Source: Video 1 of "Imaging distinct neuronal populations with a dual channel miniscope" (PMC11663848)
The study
The authors built a head-mounted, single-photon, two-LED miniscope with an electrically tunable lens, and imaged the medial prefrontal cortex of mice through a 1 mm GRIN lens. Green GCaMP6f reports calcium activity; a red protein (tdTomato or mCherry) statically labels chosen neurons.

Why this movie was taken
It appears to belong to the repeated in vivo imaging, done about weekly for months in freely moving mice, with focus and x-y offset adjusted to return to the same field. Each of the 17 frames seems to be one session, with the day printed above (Day 1 to Day 175). Grey is fluorescence; green outlines are probably detected neurons. The channel, mouse line and red arc are not explained. Axes are in µm.

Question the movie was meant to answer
How do the imaged field and the outlined objects compare from session to session?

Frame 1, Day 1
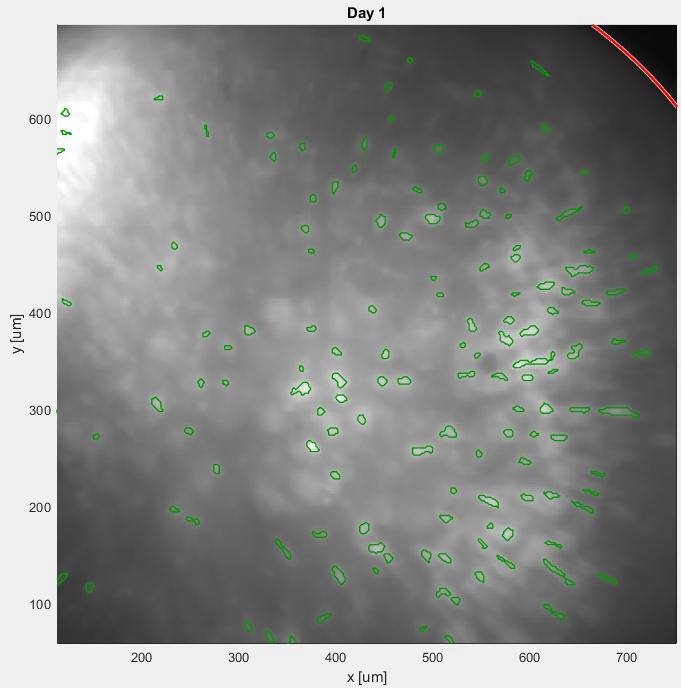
The system is a patch of medial prefrontal cortex, where excitatory pyramidal cells and local interneurons exchange the activity behind decisions and social and emotional behaviour. When a cortical neuron fires, voltage-gated channels admit calcium; in cells expressing GCaMP6f, calcium-bound calmodulin brightens the reporter within tens of milliseconds, and the signal fades as calcium is pumped out. A static protein such as tdTomato would instead mark identity whatever the cell is doing; which reporter makes the contrast here is not stated. The sessions ask whether one population can be found again over months in a living animal.

On Day 1 the tissue already offers well over a hundred outlined objects, many 10 to 20 µm across, as expected for cortical somata, so they are probably neurons. They crowd the middle and one flank of the field and thin out elsewhere, which may reflect uneven expression or focal depth. Those near the lens margin look stretched radially, probably by GRIN aberration rather than true cell shape. Diffuse haze between cells is likely neuropil and out-of-focus neurons. The saturated patch at the opposite edge could be dense expression or autofluorescent, injured tissue. One image cannot show firing, so this is a baseline map.

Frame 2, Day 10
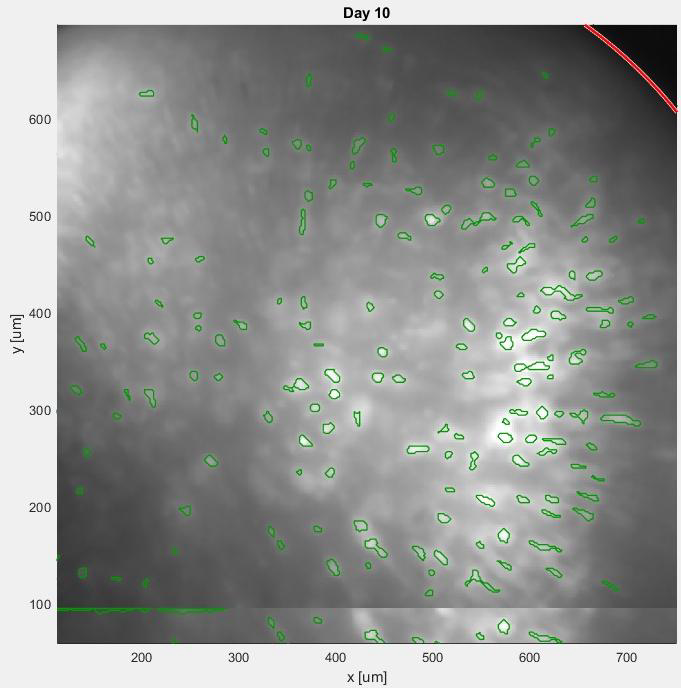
The same prefrontal neurons are still present nine days later. A side-by-side pair of cells near the centre, the cluster beside it and the large obliquely elongated cell on the crowded flank keep their relative arrangement. Cells on one side have moved up by up to about 10 µm and those on the other slightly down, which fits a small rotation when the miniscope was refitted rather than neurons migrating.

The crowded flank now glows more strongly, and some somata stand out better. More reporter, higher resting calcium or activity, or a changed focus or illumination could each explain this. Outlines gained or lost probably reflect detection and activity as well as focus, so they do not show cell birth or death.

The saturated patch has faded and lost its outlines, making fixed autofluorescence alone less likely. The band along the lower edge repeats cells from just above, probably an alignment artefact, so its outlines are not additional neurons.

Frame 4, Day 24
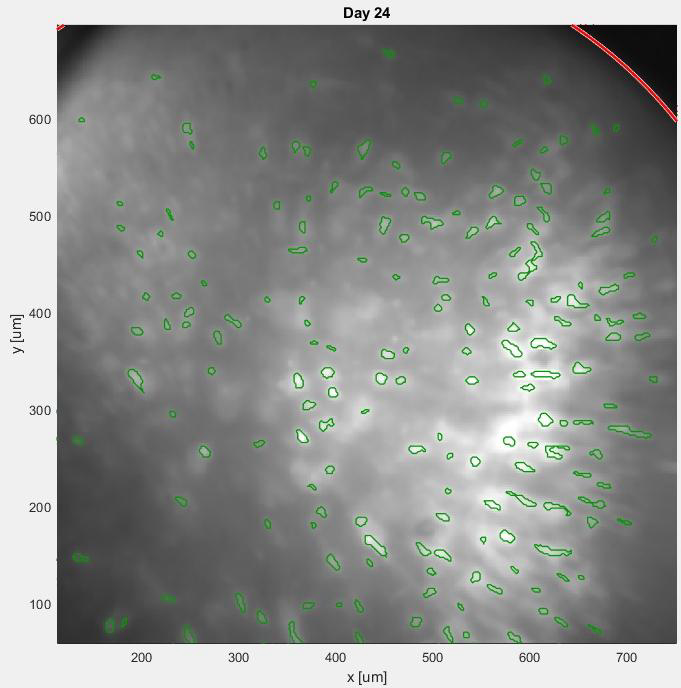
The same prefrontal neurons persist through Day 24. The central pair, its neighbouring cluster and the large oblique cell keep their arrangement, so this tissue patch is being recovered rather than replaced. Cells on the sparse flank have risen by about 5-10 µm while those on the crowded flank have sunk by a similar amount, in small steps over successive weekly sessions. Both flanks have also spread outward. Such steady drift weakens the earlier refitting explanation: tissue settling around the lens or a slow mount or focus shift now seems likelier than a random refit, and neurons would not migrate so collectively.

One neuron above the central pair, bright on Day 10, has dimmed, perhaps through lower calcium or a shifted focal plane. The once-saturated corner has faded further as the lens margin entered it, so vignetting may contribute. Along the lower edge, a continuous field with different cells replaces the repeated band, supporting the artefact reading.

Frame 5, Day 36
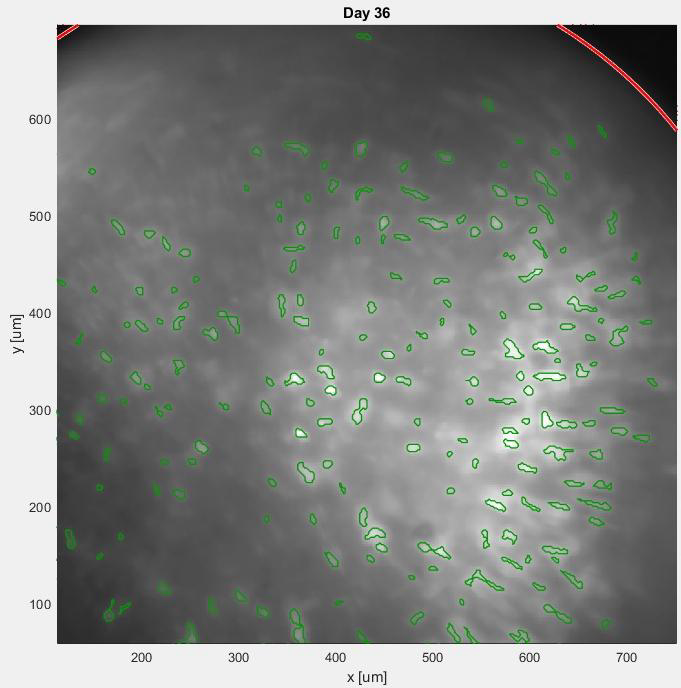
The prefrontal population stays recognisable through Day 36, while its slow drift continues but loses speed. The central pair, the neuron just above it, most of the neighbouring cluster and the large oblique cell remain within a few micrometres. Sparse-flank cells have again risen and moved outward by about 5 µm each way, and crowded-flank cells have moved outward by about 3 µm, so the sense is the same as before. The field has turned by only about 0.4° in twelve days, however, against 0.5-0.8° in each of the two preceding weeks. A drift that slows like this suits tissue relaxing around the lens better than a fault in one session. The apparent lens margin has also advanced inward without the central cells following.

Haze on the crowded flank has fallen, leaving some somata better separated. Lower neuropil activity, less reporter, weaker illumination or a changed focal plane could each do this.

Below the central pair, a tiny outline within haze has become a larger, two-lobed bright object, probably one or two neurons that became more active or came into focus. A second large bright soma has appeared below the cluster, where there was only diffuse glow. The long outline lower down is now split in two, which more likely reflects how the signal was segmented than cell division, since cortical neurons are postmitotic.

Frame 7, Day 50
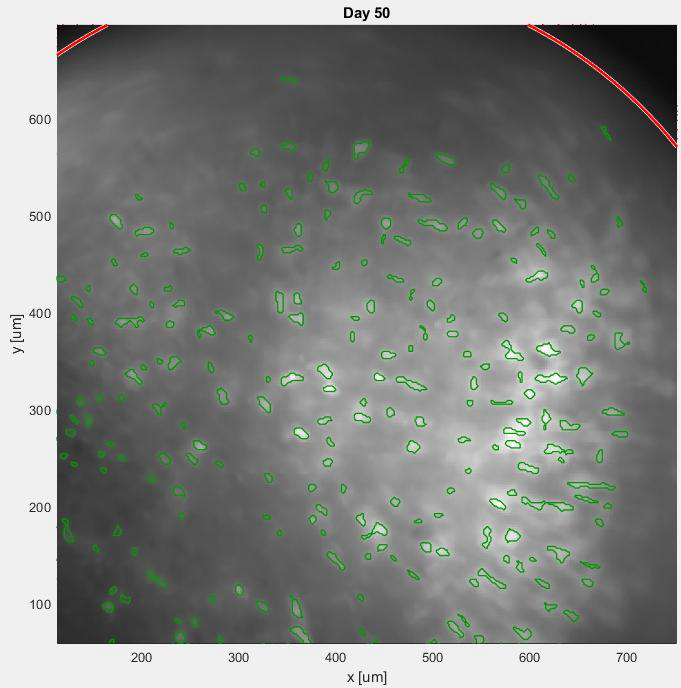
The same prefrontal neurons hold their places through Day 50. The central pair, its cluster and the large oblique cell stay within roughly 10 µm, most within 5, so the earlier rotation and spreading have largely stopped. The lens margin keeps advancing inward, though, by 8-9 µm each week, and the cells do not follow. This strengthens slow settling of tissue against the lens over a single misalignment.

Below the cluster, the large neuron that appeared by Day 36 brightens further on Day 43, then is lost from the outlines by Day 50, leaving no local brightness above its surroundings while its close neighbours remain. Such a brief, cell-specific rise and fall suits a change in calcium activity if this is the GCaMP6f channel, though a small depth shift is possible, and it does not show death.

The two-lobed object is now outlined as two bodies, favouring two adjacent neurons. Some outlines on the crowded flank have instead merged in place, as detection would produce. Many tiny new outlines on the dim flank may be faint neurons or noise.

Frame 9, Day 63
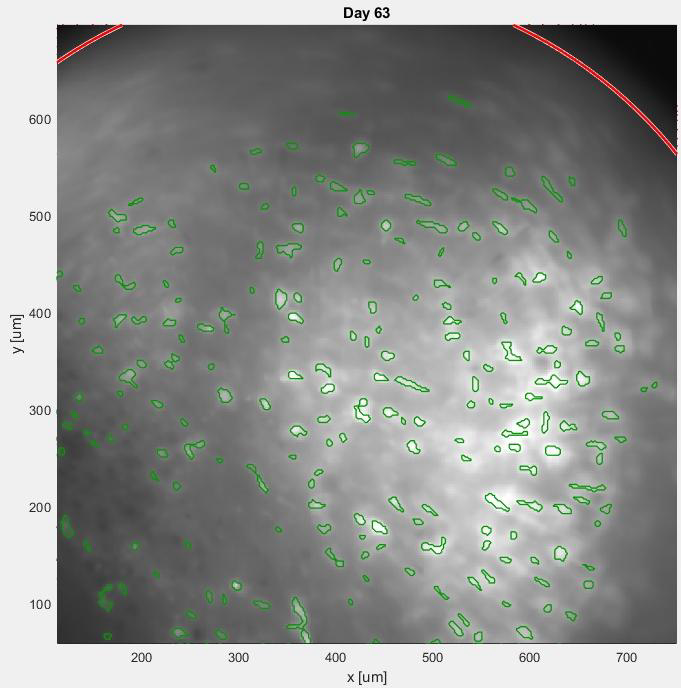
The prefrontal population stays registered through Day 63, with the central pair, its cluster and the large oblique cell staying within about 5 µm. The lens margin moves in again by Day 56 but then stops, so the steady weekly advance noted earlier does not continue, and a settling tissue-lens interface is only one possibility.

By Day 63 the haze from the centre into the crowded flank has risen, while the dimmest flank changes little. More neuropil calcium, reporter build-up or a changed focus or illumination could do this. Individual cells do not all follow: two large bright somata on the crowded flank lose about half their local brightness by Day 56, and both remain smaller and below their Day 50 brightness on Day 63, although neighbours such as the large oblique cell persist. If GCaMP6f is the reporter, these two cells probably became less active or moved out of the focal plane. Between them, an irregular body becomes a compact one by Day 63 without becoming clearly brighter, which sharper focus could explain better than activity.

The former two-lobed object remains two bodies, supporting two neurons. Two other neighbouring pairs now share outlines, probably merged by detection. Many tiny dim-flank outlines have not persisted, favouring noise or intermittently detected cells.

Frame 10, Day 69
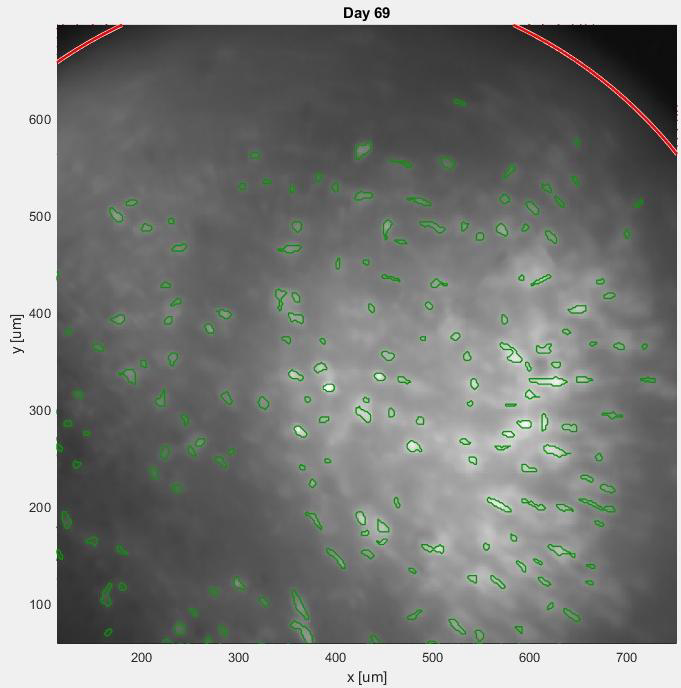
The same prefrontal neurons stay in register through Day 69, but the signal around them falls. Many central somata remain within about 5 µm and the lens margin holds still, so the tissue appears stable against the lens. Haze drops most from the centre into the crowded flank, reversing much of the Day 63 rise. Such a reversal argues against steady reporter build-up alone.

Several crowded-flank neurons that were compact on Day 63 now appear drawn out along lines radiating from the lens centre, while several central somata stay compact and bright. Neurons would not reshape in this coordinated pattern; a small focal shift is the likelier cause, because astigmatism in GRIN lenses grows toward the edge and gives separate tangential and sagittal focal planes (PMC10838304). It could also dim some cells and contribute to the weaker haze, although lower neuropil calcium or illumination remains possible. The neuron that became compact on Day 63 elongates again without dimming, which supports a focal cause for its shape. The two somata that faded by Day 56 stay faint, so their change has outlasted this shift. Fewer outlines on this flank therefore probably reflect poorer detection, not neuron loss.

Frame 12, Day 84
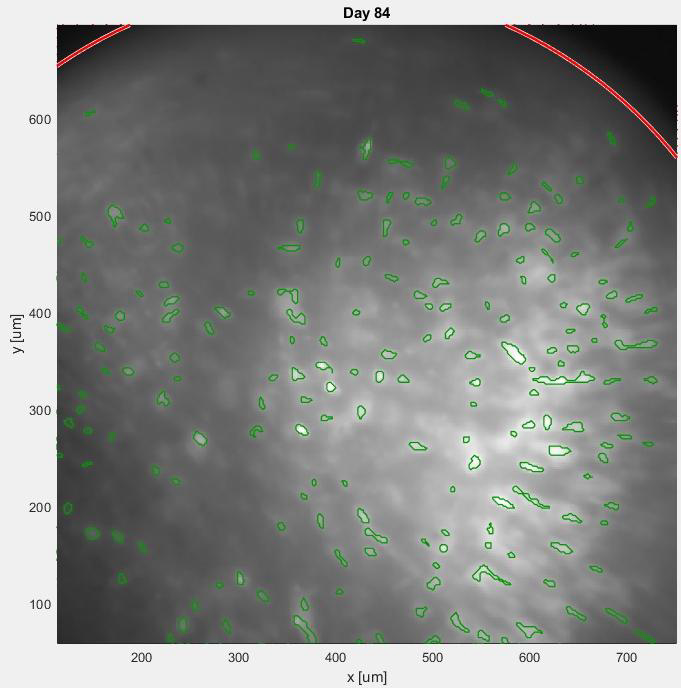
The same prefrontal neurons stay registered through Day 84, most within about 5 µm, while the glow around them recovers. The haze rises from the centre into the crowded flank, most clearly by Day 84. Peripheral cells there still look drawn out radially, so the focal shift proposed on Day 69 need not explain the earlier fall in haze. Neuropil calcium or illumination could have changed separately.

Some neurons depart from this general brightening. On the crowded flank, one of the two somata that faded by Day 56 now leaves no detectable brightness above its surroundings, and the other has not recovered, although nearby neurons remain bright. A reversible focal shift alone would not readily keep these two faint; lower activity, reporter loss or a lasting local depth change could. Between the centre and this flank, a small body has two lobes on Day 77 and one larger, brighter outline on Day 84, so two neighbouring neurons may have merged in detection as one or both brightened. A bright soma about 60 µm away flattens over the same sessions with little change in brightness, so its shape alone does not show lower activity.

Several crowded-flank neighbours now share outlines without moving together, which points to merged detection rather than fused cells. The lens margin moves in slightly by Day 77, then holds.

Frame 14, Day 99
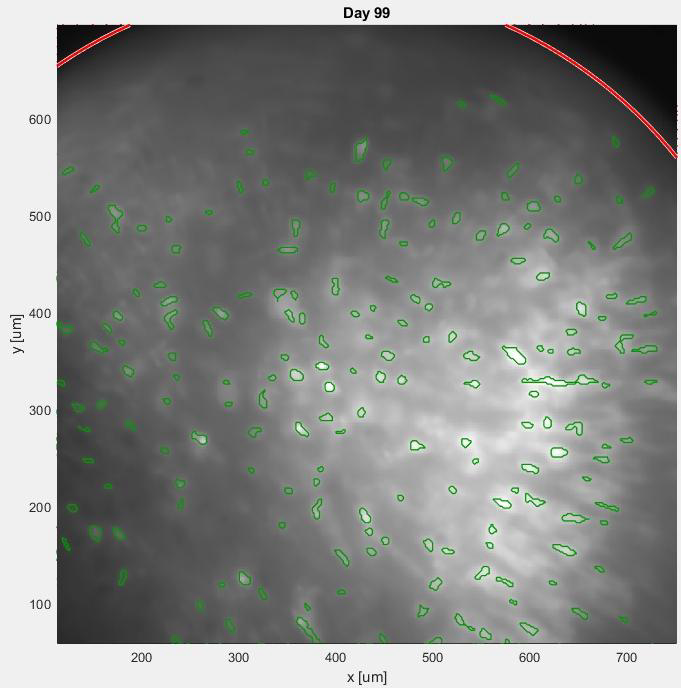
The same prefrontal neurons stay in place through Day 99, most within about 5 µm, with the lens margin fixed and the haze over the crowded flank broadly sustained. Against this stable background, the enlarged body between the centre and crowded flank becomes two-lobed again by Day 94 and leaves only one tiny outline by Day 99. Two adjacent neurons whose combined signal rose and then fell would look like this, as would a small depth change. The soma about 60 µm toward the centre regains a fuller outline, but its brightness hardly differs from Day 84, so the pair does not show a clear exchange of activity. A closer neighbour, about 20 µm from the shrinking body, grows modestly. The crowded-flank soma that had vanished by Day 77 has not returned, although neurons around it persist.

Several joined outlines resolve into neighbouring bodies that have not moved, supporting merged detection. The long horizontal outline splits by Day 94 and rejoins by Day 99, so it marks unstable segmentation rather than one neuron.

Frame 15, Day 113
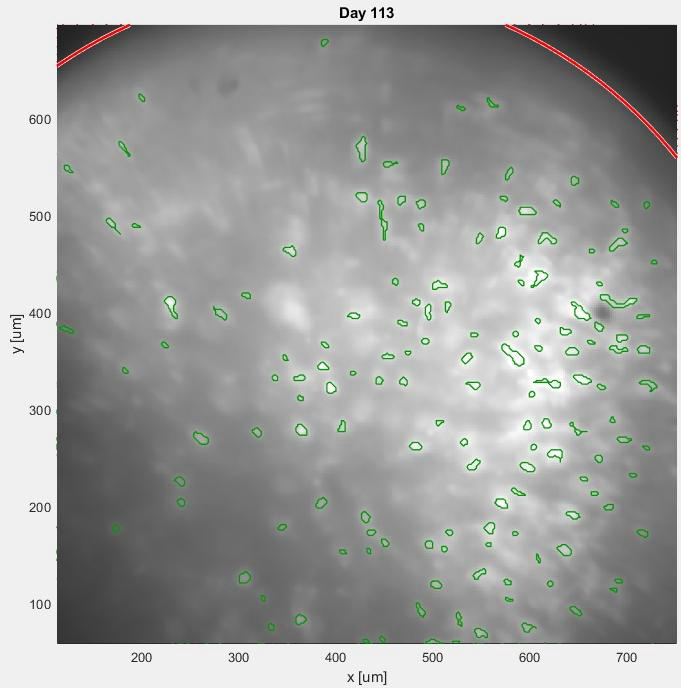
The same prefrontal neurons remain through Day 113, most within about 5 µm, including the central pair and the large oblique cell, while the glow over the sparse flank rises sharply on the side nearest the lens margin. The opposite part of that flank stays dim. More neuropil calcium could contribute, but the area beyond the lens margin also lightens, so stray light, illumination or display scaling probably explains some of it.

Many faint outlines disappear on both parts of the sparse flank. Beside the centre, four small outlines give way to one diffuse glow about 50 µm across, as out-of-focus neurons would produce; poorer focus or contrast is likelier than cell loss.

Between the centre and crowded flank, the body reduced to a tiny outline on Day 99 enlarges again, and its neighbour 20 µm away shrinks slightly. The fading was therefore reversible, making death unlikely. Changing activity, slight depth shifts or unstable merging of two neighbouring cells all remain possible.

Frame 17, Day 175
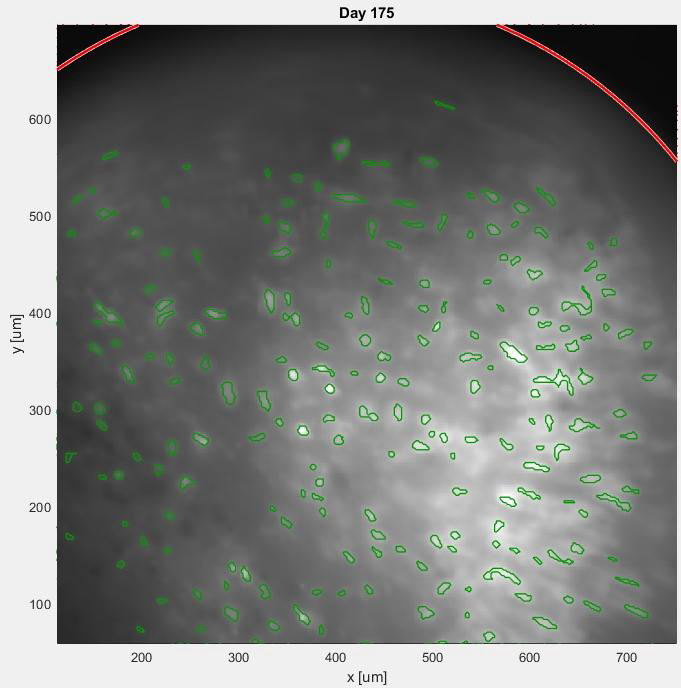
The prefrontal neurons barely change through Day 119, then, after an eight-week gap, many still hold their places on Day 175. The large oblique cell and several central somata remain within about 5 µm, so part of this population can be recovered after nearly six months.

The haze over the sparse flank has fallen sharply, and many faint outlines return there. Beside the centre, the diffuse glow resolves again into four small bodies, which supports the Day 113 reading that the neurons were obscured rather than lost. The area beyond the lens margin darkens too, so less stray light or a changed display probably contributes, alongside refocusing or lower neuropil calcium.

Recovery is uneven. Away from the centre the field has turned by one to two degrees in the opposite sense to the early drift: sparse-flank cells sit lower and crowded-flank cells slightly higher, with both flanks further out. Likely matches near the lens margin lie 10-20 µm from their former places, and crowded-flank outlines are more radial. Such a collective turn suits a refit, tilt or focal change through the GRIN lens, or movement of the tissue as a whole, better than migration of single neurons. Identity is therefore firmest centrally, and many returning faint outlines may be noise.

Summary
Prefrontal neurons keep fixed positions because mature cortical cells do not migrate or divide, while GCaMP6f brightness, if that is the reporter here, rises and falls with their calcium. From Day 1 to Day 36, cells on opposite flanks shifted in opposite vertical directions and spread outward, by up to about 30 µm on the sparse flank, while a central pair stayed almost still. The field turned by about 3° in all, fastest at first and slower with each session. Settling tissue or changing optics could explain this. The saturated corner also faded. From Day 50 to Day 119 most recognisable neurons moved about 5 µm or less between sessions, and the lens margin, which had advanced until Day 56, then barely moved. Haze over the crowded flank fell and recovered between Days 63 and 84; sparse-flank glow rose around Day 113 and had fallen by Day 175. Neuropil calcium, illumination and focus cannot be separated. After eight weeks without a session, many central neurons were still recognisable on Day 175, while the periphery had turned one to two degrees back, leaving matches near the lens margin shifted 10-20 µm.

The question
The movie answers partly. The same tissue is recovered across sessions: the central pair and its neighbours keep their arrangement on Days 1, 36, 63, 99 and 175. The large oblique cell stays recognisable but drifts outward by about 20 µm in total, mostly in small steps. From Day 36 to Day 99, about 70-80% of outlines can be paired with one in the next session after allowing for overall movement, against about 20% when the field is mirrored as a chance comparison. Across the eight-week gap, 83 of 137 still pair. The outlined set is less stable than the tissue. Outlines split, merge, vanish and return while neighbours stay put, as in the bodies that join and separate on the crowded flank. Matching is strongest centrally from Day 36 onward, and weakest near the lens margin and among faint outlines. One still per session, without cell identifiers, gives overlap of outlines but not the true fraction of neurons retained or their activity.

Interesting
First, the early rotation and spreading slowed steadily before the field stabilised, which could reflect swelling or scarring around the lens subsiding. I am fairly sure of the motion and its slowing, but unsure of the cause; tunable-lens magnification or tilt could mimic it, and the reverse turn by Day 175 shows that the field can also turn back. Static red neurons, vessel landmarks and a depth stack at each session would separate them, with glial staining at the end.

Second, single neurons changed lastingly or briefly beside stable neighbours. Two large crowded-flank somata lost about half their local brightness by Day 56 and never fully recovered, one without detectable contrast by Day 77, while a body between them stayed bright. A soma below the central cluster was bright only on Days 36 and 43. Shifts in their participation in the local network are possible; I am confident of the fading but not of its cause, since local depth changes or reporter loss could do it. Calcium traces at several focal depths, with a static label in the same cells, would test this.

Third, from Day 10 the crowded flank stayed brighter than the sparse flank through Day 175; on Day 1 the sparse side nearest the saturated corner was the brighter. The lasting gradient could reflect viral spread, cortical layer or uneven contact with the lens. I am confident it persists, not why. Registered histology for reporter, layer markers and glia would show.

